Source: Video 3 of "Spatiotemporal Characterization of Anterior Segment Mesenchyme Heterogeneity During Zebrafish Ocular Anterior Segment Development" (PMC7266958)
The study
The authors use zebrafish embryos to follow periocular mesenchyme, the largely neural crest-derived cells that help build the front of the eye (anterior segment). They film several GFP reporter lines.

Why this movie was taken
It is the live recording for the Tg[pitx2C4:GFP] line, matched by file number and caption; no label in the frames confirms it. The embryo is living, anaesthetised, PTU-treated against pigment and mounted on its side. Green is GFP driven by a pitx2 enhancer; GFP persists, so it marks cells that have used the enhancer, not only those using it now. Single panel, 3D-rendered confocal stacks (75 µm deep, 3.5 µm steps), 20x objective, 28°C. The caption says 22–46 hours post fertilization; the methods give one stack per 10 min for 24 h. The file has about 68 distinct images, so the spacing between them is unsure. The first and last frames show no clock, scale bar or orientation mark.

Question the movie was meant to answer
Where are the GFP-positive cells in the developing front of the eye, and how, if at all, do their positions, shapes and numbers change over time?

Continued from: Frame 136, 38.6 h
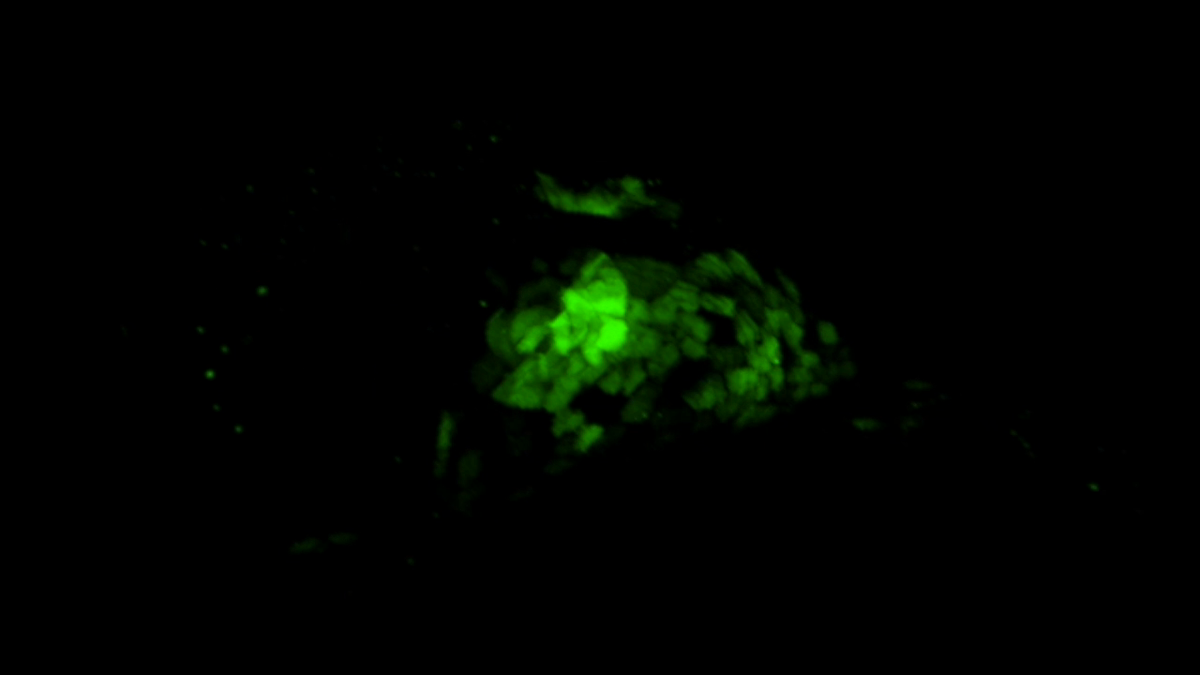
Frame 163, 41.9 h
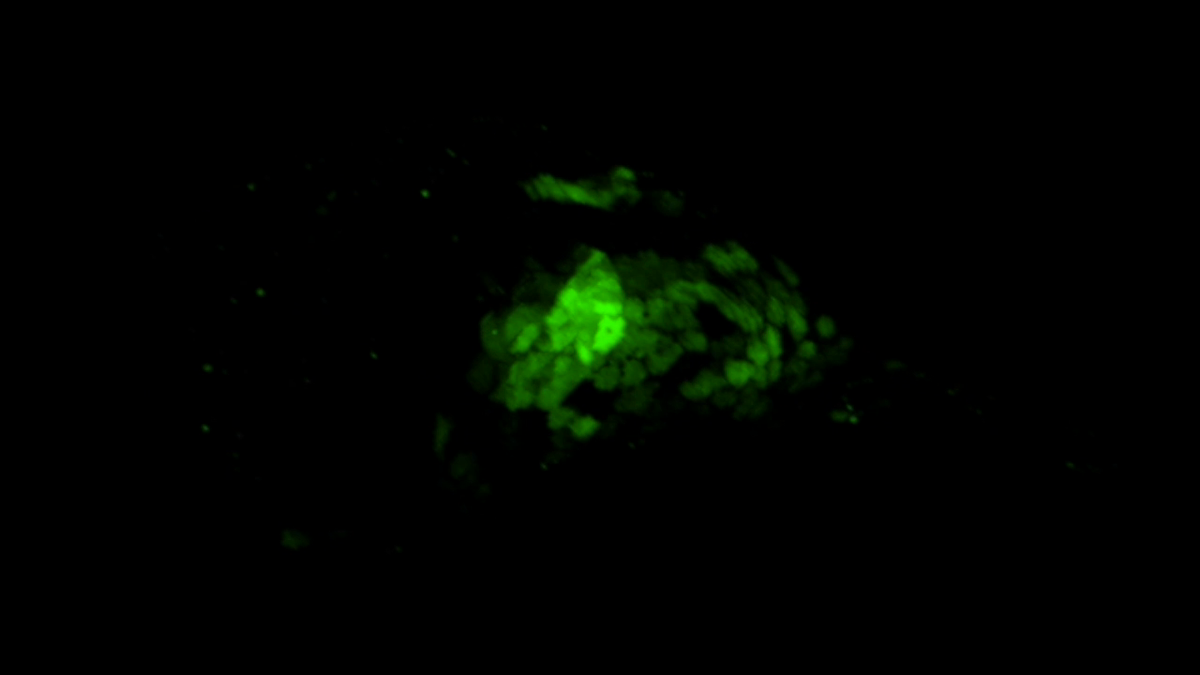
The mesenchyme keeps its territory, but cells beside the curved band rearrange around a space. A dim cell or protrusion reaches into the upper gap by 39.7 h, curls around a small hole at 40.2 h and shrinks to a rounded remnant at 40.8 h. The remnant then disappears by retraction or depth loss, leaving the gap clearly open. Cells above this gap form a more continuous curved row, probably aligning along the optic cup or lens surface. The brightest cluster becomes smoother and more tapered; a small dark spot within one bright cell could be a vacuole or a gap between overlapping cells. I see no clear division.

The cell above the cluster straightens, ending its upward probe, but does not fall back. Its front keeps its lead away from the band, and from about 40 h its rear, fixed until then, begins to follow. Extending in front and then releasing behind is how a mesenchymal cell crawls. Far below the eye, an elongated cell rounds up as its neighbour fades.

Beyond the outer corner, the spindle cells keep moving inward. The remains of the forked process, now a short line of beads that brightens at about 39 h, move inward faster and reach the nearest spindle cell by 41.9 h. This is an older process shifting or being drawn toward the eye, not clearly a new axon arriving.

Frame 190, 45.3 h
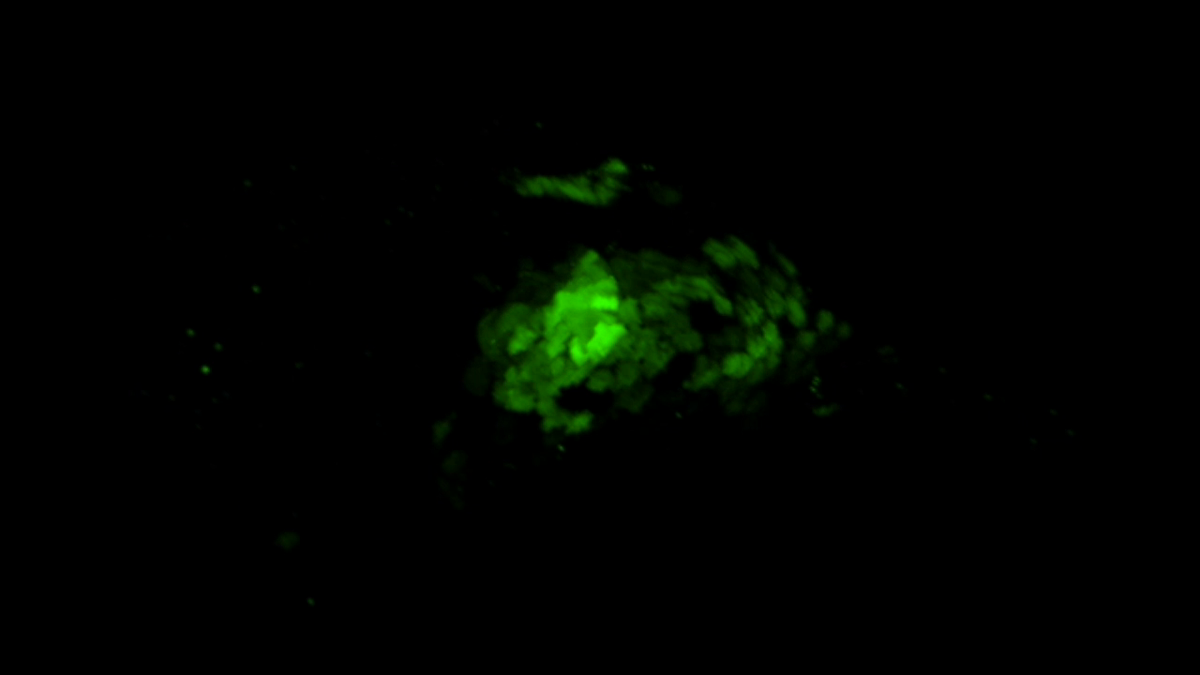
The mesenchyme continues to remodel in place, with cells changing contacts rather than spreading or visibly multiplying. The curved row above the gap, continuous with the band at 41.9 h, shortens and from about 44.2 h ends in a blunt tip, separated from the band. That alignment was therefore not stable; neighbours probably released contact, although tilt or depth loss could contribute. In the band's lower part, a rounded cell becomes elongated by 43.4 h, blends into its row and rounds up again from 44.9 h without dividing, so its rounding is a reversible shape change.

In the bright cluster, the dark spot stays within the same bright cell and is joined by a second at 43.0–43.8 h; both are gone by 44.2 h. Lasting about two hours, they could be short-lived vacuoles or gaps between overlapping cells. The brightest cells then become two angular blocks, probably by shape change, since no new cell clearly appears.

Beyond the outer corner, the spindle cell keeps moving inward while the corner hardly shifts. The bead line beside it turns toward the corner, clearly by 43.4 h, consistent with an axon branch. The cell above the cluster keeps its orientation while its rear continues to creep after its front.

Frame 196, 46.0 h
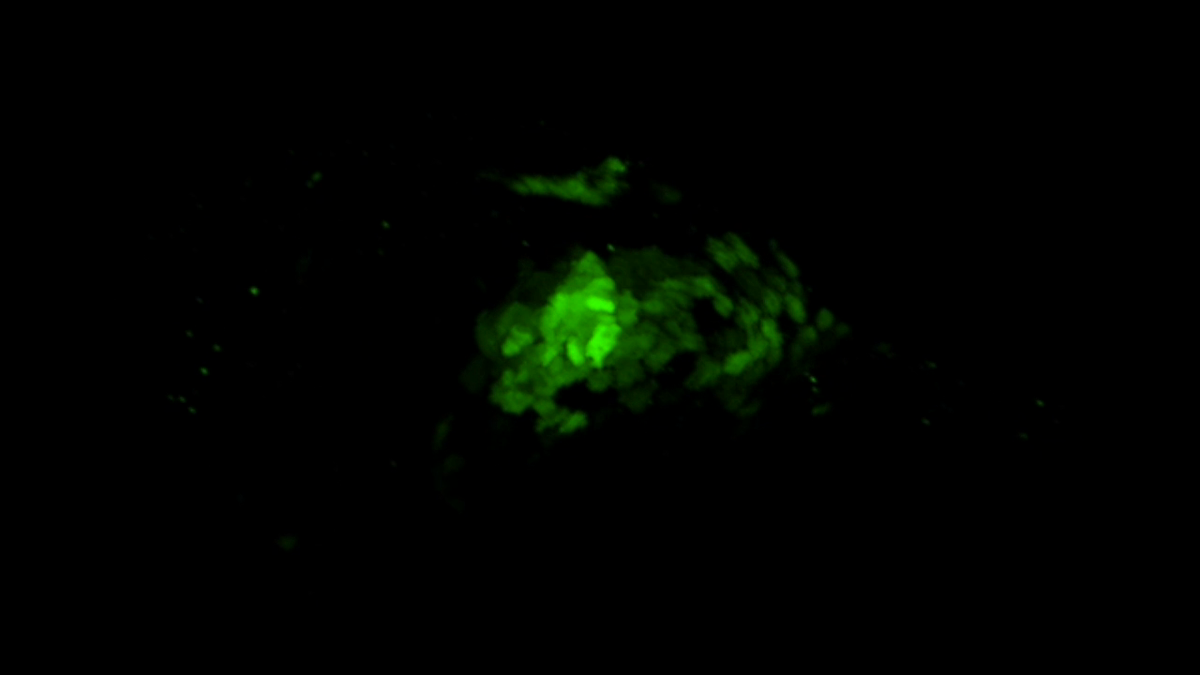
The mesenchyme ends the recording still reshaping within its territory. In the bright cluster, the larger of the two brightest blocks narrows and turns more upright by 46.0 h, pulling its edge in from the neighbours. Cell shape change explains this best, since no additional cell appears. In the band's lower part, a cell that was rounded at 45.3 h is elongated along the row from 45.6 h, so its shape keeps fluctuating without division. The end of the curved row now looks like a partly separate cell above the open gap, consistent with loosening contacts. The cell above the cluster shows a faint, thin extension at the end away from the band, possibly renewed probing.

Across 24 h, these cells mostly exchange contacts and change shape around the eye; I see no clear net spread or division. Two outlying cells are exceptions: the one above the cluster crept away from the band, and one below the eye moved into its own protrusion toward the cluster. Overlap in the cluster could hide divisions, and lasting GFP cannot show whether the enhancer remains active.

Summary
Periocular mesenchyme is a loose, largely neural crest-derived population. Other work shows that it supplies cornea, iris stroma and drainage tissue. Here lasting GFP marks cells that have used a pitx2 enhancer. At 22 h they already form a bright cluster, a curved band probably following the eye rim, and scattered outliers. Over 24 h the cells mostly reshape and exchange contacts within this territory. Outer-corner cells separate by 25.0 h, repack by 29.4 h and loosen again by 32.7 h. Dim cells partly fill the space beside the band by 32.7 h, but a gap remains at 46.0 h. The cells below the eye draw toward the cluster and reach its edge by 38.6 h, and outliers beyond the corner shift inward. Far-off cells on the opposite side drift the same way, away from the cluster, so head growth or rotation accounts for part of this. Two single cells do travel relative to their neighbours: one below the eye moves into its own strand at 34.6–36.8 h, and a spindle above the cluster creeps away from the band after about 31 h. Beaded processes, probably sensory axons, grow fastest at 22.4–26.8 h; one downward branch pauses near 29 h, resumes and stops at about 34 h.

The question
The movie answers this partly. GFP-positive cells are unevenly distributed, concentrated in one cluster and a curved band, and that pattern persists at 22.0, 32.7 and 46.0 h. Their shapes and contacts change continually, but I see no net outward spread. The group becomes slightly narrower and shorter between 25.0 and 46.0 h, though fading of dim edge cells contributes. In other work, crest cells bound for the front of the eye leave a cluster at its dorsal rim from about 22 h and cross the rim singly (PMC7323998); here the cluster persists, with no comparable stream. I see no clear division. More cells become distinguishable as the saturated cluster dims, but this does not show an increase in number. Overlap, changing depth and uncertain frame spacing prevent counting or complete tracking. Without lens, optic cup or orientation markers, I cannot say which cells entered the front of the eye. In the same study's foxd3 movie, cells come to frame a round, lens-sized opening; no such opening is resolved here.

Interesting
1. The cluster is saturated at 22.0–25.0 h but shows separate, dimmer cells by 46.0 h. Dimming is shared: the band loses about a third of its brightness over the movie, and the cell above the cluster loses about a third of its peak after 29.4 h. Looser packing in the cluster cannot explain all of this; falling enhancer activity with GFP decay, bleaching or depth could. Confidence in the dimming is high, in its cause low. Compare unimaged siblings, pitx2 transcripts and a short-lived reporter.

2. Beaded processes extend at their tips by 25.0 h, and one bead crosses the eye by 37.5 h at a similar pace, though without a visible shaft. GFP may label trigeminal sensory axons, which could interact with the mesenchyme; their growth slows near 36 h, when other work finds the head skin fully innervated (PMC2805760). Confidence that the early processes are axons is moderate, for the crossing bead low; their origin is unproven. Cross to a sensory-neuron reporter, trace the cell bodies, then ablate the axons and follow the mesenchyme.

3. The cell above the cluster stretches to more than twice its 30 h length by 38.6 h, redirecting its front on the way, and its rear follows only after about 40 h. The dim cell beside it hardly moves sideways, so this is slow crawling, perhaps held back by rear adhesion while the front samples competing cues. Confidence is high for its motility, low for the cause. Photoconvert it, image actin at shorter intervals, and disturb candidate cues or adhesion.

